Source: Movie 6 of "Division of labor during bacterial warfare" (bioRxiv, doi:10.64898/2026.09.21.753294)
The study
The authors use time-lapse microscopy, microfluidics and simulations to study how Escherichia coli makes colicin E2, a toxin released when a producing cell lyses. The colicin promoter is repressed by LexA and controlled by the SOS (DNA damage) response.

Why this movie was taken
To compare colicin-producing MG1655 strains exposed to ciprofloxacin, a DNA-targeting antibiotic that induces SOS, from time 0. The strains differ in the LexA binding site of the colicin promoter: low (top row), wild-type (middle row) and high (bottom row) binding strength. Each row shows about ten growth chambers (each 25 by 100 µm, 1.4 µm high) that connect to a flow channel. Red is a constitutive marker of the producer cells (PrpsL-mKate2). mVenus, driven by the same promoter variant, reports colicin promoter activity; it appears to be the yellow signal, though the caption does not give its colour. Grey appears to be transmitted light. No sensitive strain is mentioned. Images were taken every 3 min; the printed clock runs from 0 to 654 min. No scale bar is stated.

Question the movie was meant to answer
How do the cell populations and the colicin reporter signal in the chambers change over time under ciprofloxacin, and does this differ between the three promoter variants?

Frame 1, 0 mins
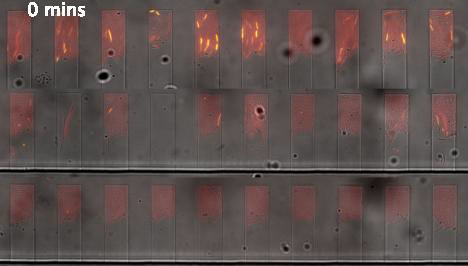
Each chamber holds a small colony of *E. coli* producers that carry the colicin E2 system, growing at the closed end and free to spill toward the flow channel. LexA normally sits on the colicin promoter and keeps it off. When DNA is damaged, RecA assembles on single-stranded DNA and triggers LexA self-cleavage, which opens the SOS genes and the colicin promoter; in colicin systems generally, a lysis protein then kills the producer as it releases toxin. Ciprofloxacin traps gyrase on broken DNA, so it should push whole populations into SOS, testing how far LexA binding strength sets who fires and when.

At time 0 the colonies still reflect basal behaviour. mKate2-marked producers pack roughly the inner half of most chambers, though one wild-type chamber looks empty and another holds only sparse, elongated cells. With weak LexA binding, several cells in most chambers already shine with mVenus; the wild-type row has only scattered reporter-bright cells, and the strong-binding row almost none. This gradient fits leakier repression letting more spontaneous SOS events through. Many bright cells are long, probably because SOS has blocked their division through SulA, although neither SOS nor lysis is measured directly here.

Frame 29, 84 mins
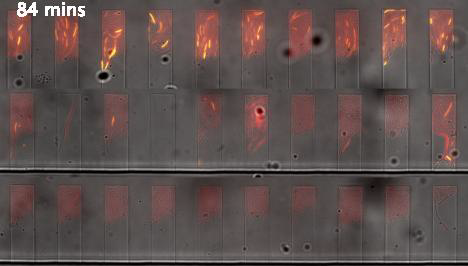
Weakly repressed producers are moving from isolated firing towards a broader colicin response. By 84 min their chambers hold many long cells with intermediate to strong mVenus, including one colony that started with no reporter-bright cells. Ciprofloxacin damage is probably lowering LexA enough to open this weak site in more cells, while SOS-blocked division would explain the filaments. Bright cells come and go throughout, so each colony is turning over, but lysis cannot be told apart from cells being pushed or washed out.

The wild-type promoter lags: reporter-bright cells remain few, although several colonies now carry elongated cells. Strong-binding producers stay almost dark, as expected if a tighter site holds LexA until its level falls further. Single cells do fire, however: one brightens from 54 to 69 min and leaves by 72 min together with the outer part of its colony, which looks like washout. Another strong-binding colony thins abruptly between about 60 and 72 min, leaving thin filaments; with no mVenus rise beforehand, washout is likelier than colicin-driven lysis. The absence of a synchronous switch suggests damage is still mild or uneven between cells.

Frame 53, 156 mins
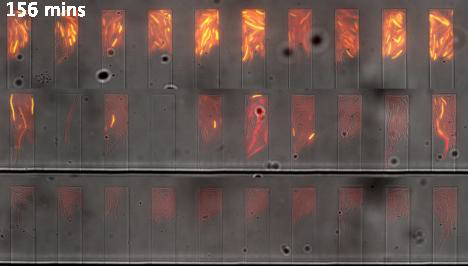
Weakly repressed producers now switch on the colicin promoter almost colony-wide. The broadening at 84 min was partly transient: several of these colonies lose bright cells by about 108 min, leaving dimmer ones, before mVenus climbs from about 132 min. By 156 min nearly every cell in the brightest colonies reports promoter activity, though others lag. Ciprofloxacin damage has probably lowered LexA below what this weak site needs in most cells. The packed colonies show that firing has not yet led to mass lysis.

Wild-type producers still fire individually, with new bright cells in several colonies, including long filaments along a chamber wall. One bright cell stays in place for the full 72 min, so strong promoter activity need not mean prompt lysis.

With strong binding, only isolated cells flare, between about 105 and 150 min, and all are gone by 153 min. The brightest climbs steadily from 132 min, is replaced by two short bright pieces at 147 min, and is down to one compact spot at the colony edge at 150 min, so it may have broken up by lysis before being carried off. Cells in this row look increasingly filamentous, and the thinned colony has refilled its chamber, so growth continues despite the drug.

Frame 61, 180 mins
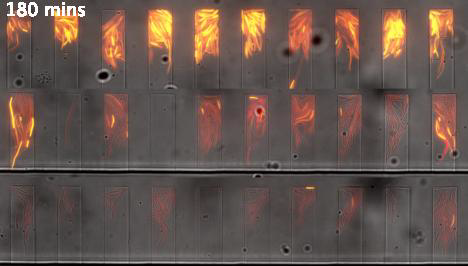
Weakly repressed producers have deepened their response: mVenus rises strongly within colonies, and laggards brighten too, so this promoter is probably close to fully open in many cells. Two of these colonies shrink. One loses most of its outer cells by 165 min, then partly refills with bright cells; the other sheds bright cells toward the channel, so some loss is outflow, although lysis may contribute.

Wild-type producers are starting to recruit beyond isolated cells. In one colony a dim filament becomes bright and lengthens toward the outlet, while bright neighbours persist along the walls. Another loses its brightest cells, but long cells with intermediate mVenus appear in their place. Continued elongation fits SOS-blocked division alongside active growth.

Strong-binding colonies thin markedly, two almost emptying, without a preceding mVenus rise. Washout of filaments is thus likelier than colicin-driven lysis, though direct drug killing is possible. One cell at a closed end fires by 165 min and persists, and a few others brighten modestly, suggesting that even the tight site is beginning to yield.

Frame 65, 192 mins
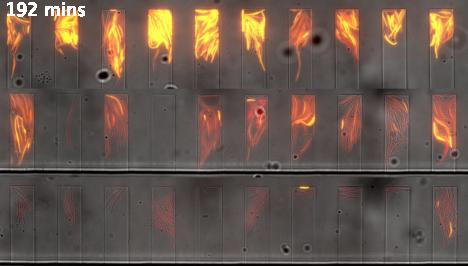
Weakly repressed producers keep the colicin promoter strongly on, and laggards are still brightening, but the response now coincides with a sharp loss. One intensely mVenus-bright colony collapses to a few curled filaments between 183 and 192 min. A detached clump moves toward the outlet on the way, so outflow accounts for part of this; lysis may have loosened the packing. Neighbouring colonies that are just as bright stay full, so promoter output alone does not set when cells are lost.

Wild-type producers recruit further: a curved bundle of filaments intensifies, and a previously dark colony gains several intermediate cells. A long-bright cell inside one colony loses most of its mVenus between 189 and 192 min, leaving a dim, mKate2-tinted trace in the same place while its neighbours stay, which fits lysis better than washout.

In the strong-binding row, one colony loses most of its dim cells at 192 min, apart from a few along the closed end, while its single fired cell remains beside them. This strengthens the case for loss without colicin lysis. Elsewhere a filament brightens and a second begins to, so the tight site is yielding only cell by cell.

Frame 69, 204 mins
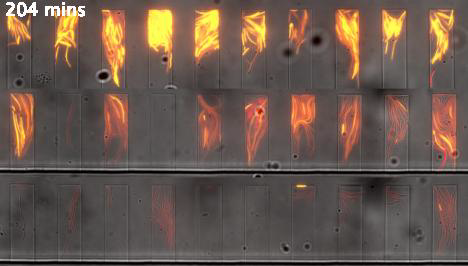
Weakly repressed producers are now losing cells while the colicin promoter stays strongly on. Several mVenus-bright colonies loosen from packed masses into separate filaments, and detached bright cells lie between colony and outlet, so outflow contributes; lysis probably opens the packing. One saturated colony remains full, while another brightens and sends filaments outward, so colonies are staggered even at similar promoter output.

Wild-type producers give stronger evidence of lysis. An intensely bright, curved bundle disappears between 195 and 198 min, although dimmer filaments on both sides, including some nearer the outlet, stay put. Those survivors gain mVenus, and released colicin could in principle induce neighbours. But cells in separate chambers brighten at the same time, so drug-driven SOS is the simpler cause. Another wall-side bright cell vanishes by 204 min, yet similar cells persist elsewhere.

Strong-binding producers remain mostly dark and two more colonies empty. Their brightest filament slides outward before disappearing, which favours washout. A few dim cells stay beside the persistent fired cell at the closed end.

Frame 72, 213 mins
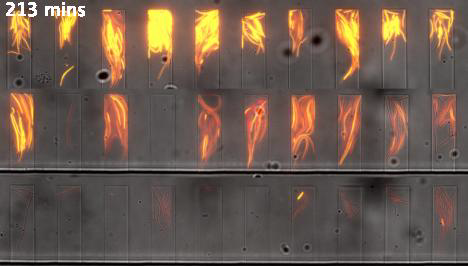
Wild-type producers are now recruiting most of their filaments into the colicin response, while the first to fire are being lost. One long filament brightens steadily and lengthens almost to its outlet, and the neighbouring colony, dim at 204 min, gains mVenus in many cells at once, as expected if falling LexA is reaching a threshold colony-wide. In the elongating filament's chamber, a short, intensely bright wall-side cell tilts, then vanishes between 207 and 210 min, leaving only a faint trace while its neighbours stay, which suggests lysis. By contrast, another colony loses its bright outer bundle and many dimmer cells together, so outflow probably dominates there.

Weakly repressed producers still hold high promoter activity but keep shedding filaments at their outer edges; some detach before disappearing. The saturated colony remains packed.

With strong binding, the persistent fired cell swings away from the end wall yet survives, now about 48 min after firing. Most companions stay dark, and one dim colony thins further.

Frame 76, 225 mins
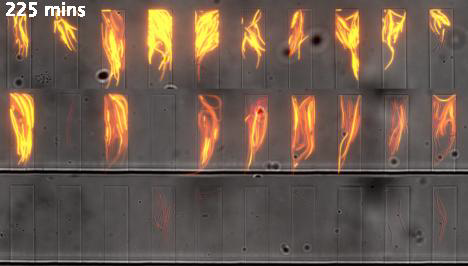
Weakly repressed producers now lose cells even from the colony that had stayed packed. Its outer edge starts to open by 222 min and frays into separate, strongly mVenus-bright filaments by 225 min. Lysis within the mass would loosen it this way, but outflow clearly contributes: in another colony, filaments slide toward the outlet by 222 min and are gone one frame later.

Wild-type producers instead gain promoter activity while largely keeping their numbers. Two dense colonies brighten broadly, and one filament lying along a closed end switches on progressively from about 219 min, so LexA is probably still falling across this row. Some bright filaments reach the outlet, and one such group then disappears, as expected for washout.

Strong-binding producers dwindle to sparse, dim filaments in a few chambers. Their long-lived fired cell is dimmer by 216 min and gone by 219 min, about 50 min after firing. Its dim companions go too, so lysis and washout cannot be separated. Another fired cell, in the end chamber, is carried outward with its colony by 216 min and is gone at 219 min, which favours washout. The row's general depletion still precedes any colony-wide colicin response.

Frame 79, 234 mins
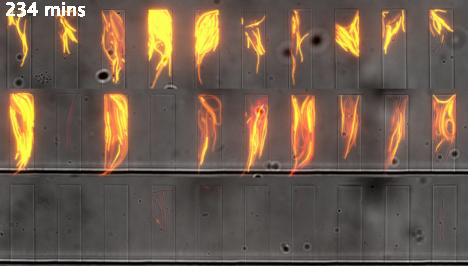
Weakly repressed producers keep the colicin promoter strongly on, but their losses now look selective for the most active cells. One colony drops its brightest mVenus filaments between 228 and 231 min while dimmer, intermingled siblings remain, which fits lysis of the earliest or strongest responders. A colony several chambers away loses its long outward bundle over the same 3 min, where washout is equally plausible. The densest colony frays no further: its inner mass stays packed, so the opening at 225 min did not start a collapse.

Wild-type producers are still climbing. Several colonies brighten broadly, including the one that lagged most, and filaments lengthen to the outlet, so elongation continues alongside promoter activation. Losses have begun here too: one colony loses a wall-side filament by 228 min, and another loses much of its bright bundle by 234 min; both lay near the outlet, so the cause is unclear.

Strong-binding producers are almost gone. One group of dim filaments largely disappears between 228 and 231 min without mVenus rising first, again favouring washout or drug killing.

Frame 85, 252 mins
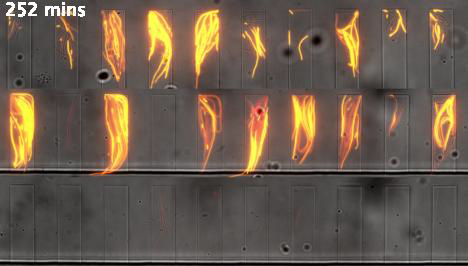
Weakly repressed producers are now breaking up where their colonies are sparse, while wild-type producers keep recruiting. From about 243 min, mVenus-bright filaments in several weak-binding chambers give way to short, separated pieces, and by 252 min one chamber retains only faint remnants. Lysis of some cells or segments probably explains this better than outflow alone, because pieces remain near the closed end; renewed division could also make short cells, but would not explain the loss of signal. One dim filament detaches and drifts out, so washout continues. The densest colony opens along one side by 249 min, yet keeps a large bright mass.

Most wild-type colonies stay full. One concentrates a strongly bright bundle that streams past its outlet, and another brightens modestly. In a third, a bright filament slides outward from 243 min, reaches the outlet at 249 min and is gone with several companions at 252 min: clear washout.

Strong-binding chambers hold only a few dim filaments, with no new firing.

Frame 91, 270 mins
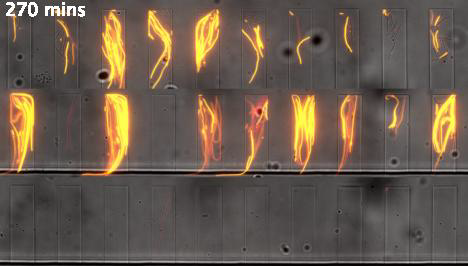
Weakly repressed producers now give the clearest sign yet of lysis. In one sparse chamber the mVenus-bright cells disappear by about 267 min, yet faint cell-like outlines remain in transmitted light, as expected if cells lose cytoplasm and both fluorescent proteins but leave their envelopes behind. This supports lysis for the fragmentation noted at 252 min. In a neighbouring colony, a dense mass thins to one long filament by 261 min. Near its outer tip mKate2 and mVenus then lie side by side, as if that half swung between the two exposures, and it is gone at 264 min while the inner half stays. These were probably separate cells, and the moving one was probably washed out. Another filament slides outward before vanishing, so washout continues. Survivors are still strongly active, and one laggard colony brightens markedly.

Wild-type producers recruit further: one dense colony brightens broadly and a sparse one gains a strong responder. Elsewhere a bright wall-side bundle vanishes between 267 and 270 min while dimmer siblings and an outer bright filament persist, which fits selective lysis.

Strong-binding chambers stay almost empty, without clear firing.

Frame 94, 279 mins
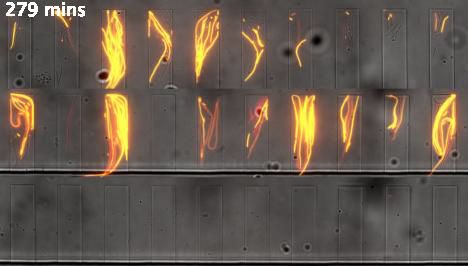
Wild-type producers have now moved from recruitment into heavy loss, with their most active cells going first. One dense colony loses much of its bright outer bundle between 273 and 276 min. In another, a strongly mVenus-bright filament disappears over the same step while its dimmer, looped neighbours stay, which fits selective lysis. Washout still competes elsewhere: a filament reaching past its outlet is gone by 273 min, leaving a short bright piece inside. Two other colonies remain dense and bright.

Weakly repressed producers show one loss step by step. A lone bright filament holds its position through 273 min, fades toward mKate2 by 276 min, and by 279 min is only a faint outline with specks. Because it never moves outward, lysis is the best reading; its envelope probably leaks fluorescent protein over a few minutes. Similar outlines replace segments in nearby chambers, while two packed colonies persist.

Strong-binding chambers lose a last dim trace without firing, so they add nothing about the tight promoter.

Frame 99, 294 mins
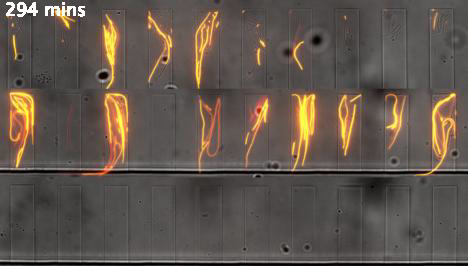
Cell loss, probably including lysis, now reaches even the densest producer colonies. The packed weak-binding colony thins from 282 min, then loses about a third of its cover between 288 and 291 min, leaving a narrow mVenus-bright bundle; a drop that abrupt could include outflow. In one nearby chamber, separate pieces replace a long filament; its outer part stays in place, dims toward mKate2 at 285 min and is almost gone by 288 min, repeating the leakage sequence seen earlier. Another colony loses its outlying filaments by 291 min. Yet some equally bright cells persist throughout, so lysis timing remains variable from cell to cell.

Wild-type colonies follow with a lag. Between 288 and 294 min, the densest loses much of its brightest mass while dimmer, intermingled filaments remain, which argues against simple washout. Those survivors are still active: elsewhere, dim filaments gain mVenus and lengthen, one reaching its outlet and another extending into the channel. Recruitment and probable lysis therefore overlap within this row.

Strong-binding chambers hold no clear producers, so the tight promoter can no longer be assessed.

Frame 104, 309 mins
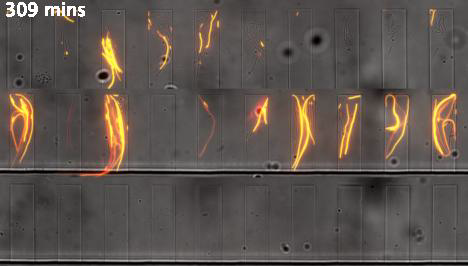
Wild-type producers now show the stepwise loss seen earlier only with weak LexA binding, strengthening the case that they too are lysing. In one dense colony, a strongly mVenus-bright filament bent along the closed end and side wall fades toward mKate2 in place at 297 min. By 300 min it has mostly gone, leaving textured outlines while its neighbours remain. A filament in another colony fades similarly. Others are still responding: one initially dim filament lengthens and brightens. Washout continues in parallel: elsewhere a bright filament slides to the outlet by 306 min and is gone by 309 min, along with its looped, dimmer neighbour.

Weakly repressed producers are down to fragments in most chambers. One filament's outer stretch repeats the leakage sequence, whereas a connected-looking network breaks up between 300 and 303 min, leaving faint outlines and bright inner pieces. The densest colony shifts outward from its closed end but stays strongly active.

Strong-binding chambers remain empty.

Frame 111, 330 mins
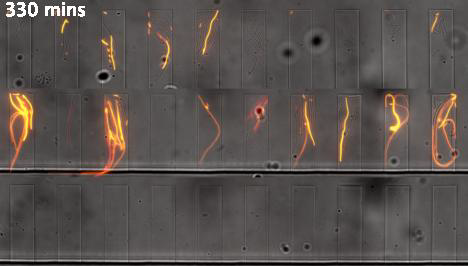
Wild-type producers are now losing their strongest responders cell by cell, while dimmer siblings keep growing beside them. In one chamber, a long, mVenus-bright filament leaves only traces by 318 min; a short cell at the closed end dims in place toward mKate2 and is gone by 327 min, yet the third filament stays bright. Elsewhere one of two short, bright cells fades in place to a faint trace by 321 min, and its partner is reduced to an mKate2 residue between 327 and 330 min. These in-place losses fit lysis. Another colony loses its bright wall-side cell by 315 min, and its looped survivors then lengthen, as expected if immunity protein shields producers from released colicin.

One strongly active filament elongates to its outlet and persists there before vanishing between 324 and 327 min, by lysis or washout. High promoter activity therefore does not stop growth at once; in colicin E2 generally, CsrA blocks translation of the lysis protein and so delays release (PMC5916893).

The densest weak-binding colony thins, then breaks into fragments between 324 and 327 min. Strong-binding chambers remain empty.

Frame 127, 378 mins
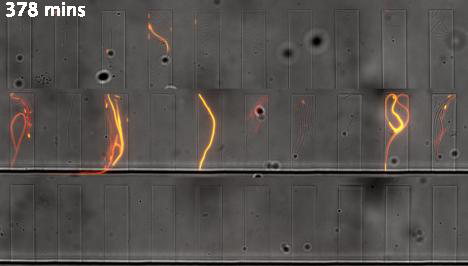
Wild-type producers are now lysing one after another within the same chamber, which suggests that each cell reaches lysis on its own schedule. One bright bundle loses its filaments singly until one mVenus-bright cell remains; by 378 min that cell is mKate2-rich fragments in place, while the dim loop touching it is intact. Other colonies go abruptly. One is reduced to specks and outlines by 333 min. In the end chamber a filament gains mVenus and a dim loop lengthens into the flow channel. Bright and dim cells then vanish together between 351 and 354 min, leaving outlines only near the closed end, so washout probably joined lysis there. A lone bright filament near its outlet is gone by 357 min without clear residue, so washout is possible.

One late responder brightens strongly and elongates to its outlet. In the sparse chamber, faint cells that have barely moved and never fired lose mKate2 in place after 351 min, leaving thin outlines; such decay therefore needs no detectable promoter activity.

Weakly repressed producers are nearly finished. One filament slides outward and is gone by 348 min; another dims toward mKate2 and is lost by 378 min, leaving faint outlines. A single dim survivor brightens modestly. Strong-binding chambers remain empty.

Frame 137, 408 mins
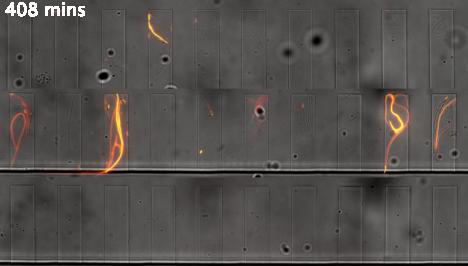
A wild-type producer now gives the clearest whole-cell lysis in this movie. Its lone filament spans the chamber with intense mVenus through 390 min. At 393 min it is suddenly dim: the inner end has faded to an mKate2 trace, the outer end has drawn back from the outlet, and by 399 min little more than two specks remains, still in place at 408 min. Loss of fluorescence along the whole length fits envelope failure and leakage within minutes; the shortening probably reflects lost turgor. Washout would not leave fixed remnants.

Other wild-type cells remain active. The coiled bright filament and its dim loop persist, and in the end chamber a faint filament gains mVenus along its length. From the dense bundle, a weakly active filament extends farther into the flow channel, so growth continues under the drug.

In the weak-binding survivor, an outer piece separates by 387 min, turns, and is gone by 399 min, probably washed out. The inner piece stays and brightens, so this looks more like late division or end-to-end cells parting than lysis. Strong-binding chambers remain empty.

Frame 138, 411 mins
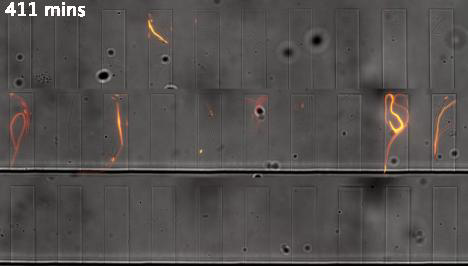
Wild-type producers lose most of their densest remaining bundle within 3 min, probably through lysis and washout together. The strongly mVenus-bright material, which ran from the closed end to the outlet, now shines only in a mid-chamber stretch. Its inner and outer continuations are thin, mKate2-tinted traces along much the same path, with a small bright fragment near the outlet. Dimming in place fits leakage from one or more lysed filaments; the bright stretch may be a separate cell still intact or a filament caught partway through emptying.

The weakly active siblings beside it vanish too, as does debris near the closed end, and the strand in the flow channel dims and shortens. Lysis at promoter activity that low would be unexpected, so flow probably pulled these out once the bundle loosened, although lysis of some cannot be excluded.

Elsewhere the coiled filament and the dim loop hold steady, so this loss is local. Strong-binding chambers remain empty.

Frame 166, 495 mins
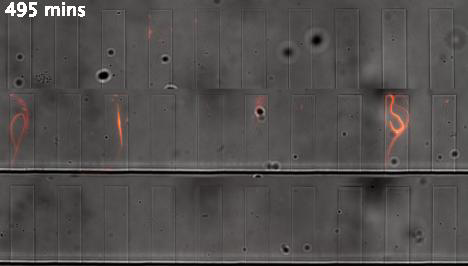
The remaining producers split into two fates: a few are still lost early in the interval, while the rest appear to arrest. The last weak-binding cell, still bright at 417 min, has collapsed to specks in place by 420 min, which fits lysis. In the wild-type end chamber, the active filament elongates until its tip reaches the flow channel at 426 min and is gone at 429 min. Its dim sibling outlasts it briefly, shifts outward and is gone by 435 min. Loss just after reaching the flow favours washout, though lysis of the bright cell is possible.

The wild-type coil and the dim loop in the first chamber then hold almost the same shape to 495 min, so elongation has probably stopped. The coil loses about two-thirds of its mVenus over some 75 min, unlike the minutes-long losses seen in lysing cells. The mid-chamber stretch loses only about 40% over the same time. Photobleaching without new synthesis should dim both alike, so the coil is probably also leaking slowly. These cells may be dead or metabolically spent before completing lysis.

The mid-chamber stretch noted at 411 min persists while dimming, so it was not caught in rapid emptying. Strong-binding chambers remain empty.

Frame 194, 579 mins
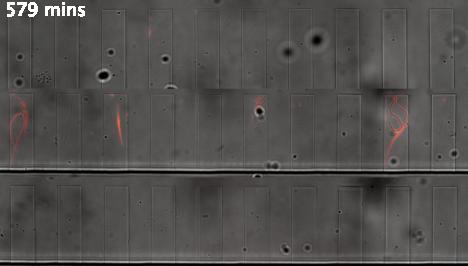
The coiled wild-type producer now empties slowly, leaving its envelope behind. Until about 537 min it loses mVenus relative to mKate2 while holding its shape. From 552 min the coil also dims in mKate2, and by 579 min two thin edges trace its former course around a dim interior. The adjoining stretch toward the outlet stays brighter and may belong to another cell. Loss of cell contents without movement fits a leaking envelope, but over tens of minutes rather than the few minutes of earlier lyses. Weak or late lysis-protein action could cause this, as could passive decay of a cell killed by the drug. Photobleaching cannot explain the hollowing, because the mid-chamber stretch imaged alongside keeps much more of its mKate2.

The looped filament in the first chamber and the mid-chamber stretch keep their shapes and fade only gradually, consistent with arrested cells making little new reporter. Weak-binding chambers retain only fading traces, and strong-binding chambers remain empty, so no regrowth is visible under ciprofloxacin.

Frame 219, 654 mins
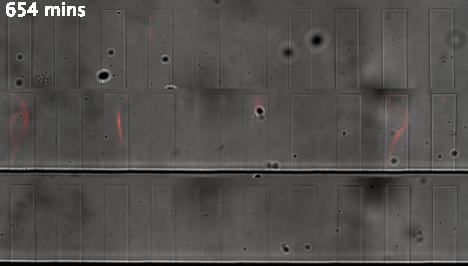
The remaining wild-type producers only fade, with no growth or new promoter activity, so the visible response is over. The coil's contents continue to drain: by 591 min part of it has lost most of its mKate2, leaving a dark outline in transmitted light that keeps its course to 654 min. A persisting outline without fluorescence supports a leaky envelope, although what made it leak remains unknown. The stretch toward the outlet dims more slowly. The first chamber's looped filament also fades in place. The mid-chamber stretch no longer shows clear mVenus but keeps the strongest mKate2, so it is probably an inert cell with a mostly intact envelope.

Weak-binding chambers keep one barely visible trace, and strong-binding chambers show no regrowth. Across the movie, weaker LexA binding brought earlier, broader firing and the wild-type site lagged, as expected if falling LexA frees weak sites first. Strong-binding colonies vanished largely unfired, so that row cannot show whether a tight site merely delays colicin expression or prevents it.

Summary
LexA represses the colicin promoter until DNA damage triggers its RecA-assisted self-cleavage; in colicin systems generally, a lysis protein then releases the toxin. At 0 min, mVenus reported scattered firing mainly in weak-binding colonies. Under ciprofloxacin, these colonies fired broadly from about 138 min, reached half their peak reporter-bright area by 165 min and peaked near 219 min. Single colonies began collapsing from about 183 min; the row's bright area halved by 276 min, most chambers held fragments by 309 min, and the last bright cell collapsed by 420 min. Wild-type producers fired singly until about 180 min, reached half their peak by 222 min and peaked near 258 min. Their heavy losses began around 273 min and continued past 400 min. Filaments kept elongating while the promoter was active, as expected when SOS blocks division but not growth. Many bright cells lost fluorescence in place within minutes, often leaving outlines, which fits lysis; others slid out. Strong-binding colonies showed rare firing, thinned sharply from about 165 min and were empty by 294 min. After about 440 min, the remaining wild-type cells stopped elongating and faded.

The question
The movie answers partly. Weaker LexA binding brings more basal firing and a broad response about 55 min earlier than the wild-type site. Other work likewise links firing in colicin genes to LexA binding affinity (PMC2994835). By 270 min wild-type colonies are near their brightest and most weak-binding chambers are depleted; by 378 min one modestly active weak-binding cell remains, against several wild-type filaments. No population regrows by 654 min. In the companion movie of these strains without ciprofloxacin, each strain's chamber stays packed for about 16 h, so the drug probably underlies the emptying here. The effect of strong binding remains unresolved, because those cells mostly disappear unfired. Washout, drug killing and colicin lysis cannot be fully separated, and LexA itself is not measured.

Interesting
Promoter activity and lysis are loosely coupled. Similarly bright siblings disappear at very different times, and some elongate strongly first. Lysis-protein translation, which CsrA delays in colicin E2 (PMC5916893), may vary between cells. Released colicin might also induce neighbours, although separate chambers brighten together. I am confident of the variability, less of its cause. Tracking single cells with a lysis-protein reporter and a lysis-gene deletion would test it.

Strong-binding colonies empty before either other row, although most cells never fire. Without the drug this strain keeps its chamber full, so ordinary outflow of a dividing colony is not enough; drug killing, failure to replace filaments lost to flow, or chamber position could explain it. The early loss is clear; its cause is uncertain. Swapping strain positions, adding a membrane-integrity dye and including a colicin-free strain would distinguish these.

Some wild-type filaments escape rapid lysis and hold their shape for hours; one coil empties over tens of minutes, leaving an outline. Static cells in one sparse chamber also lost mKate2 in place without ever firing, so an outline alone does not prove colicin lysis. The survivors may have too little energy to complete lysis, or be drug-killed cells decaying. I am moderately sure they arrest. Propidium iodide, a membrane-potential dye and drug removal would test viability, alongside a lysis-gene deletion.

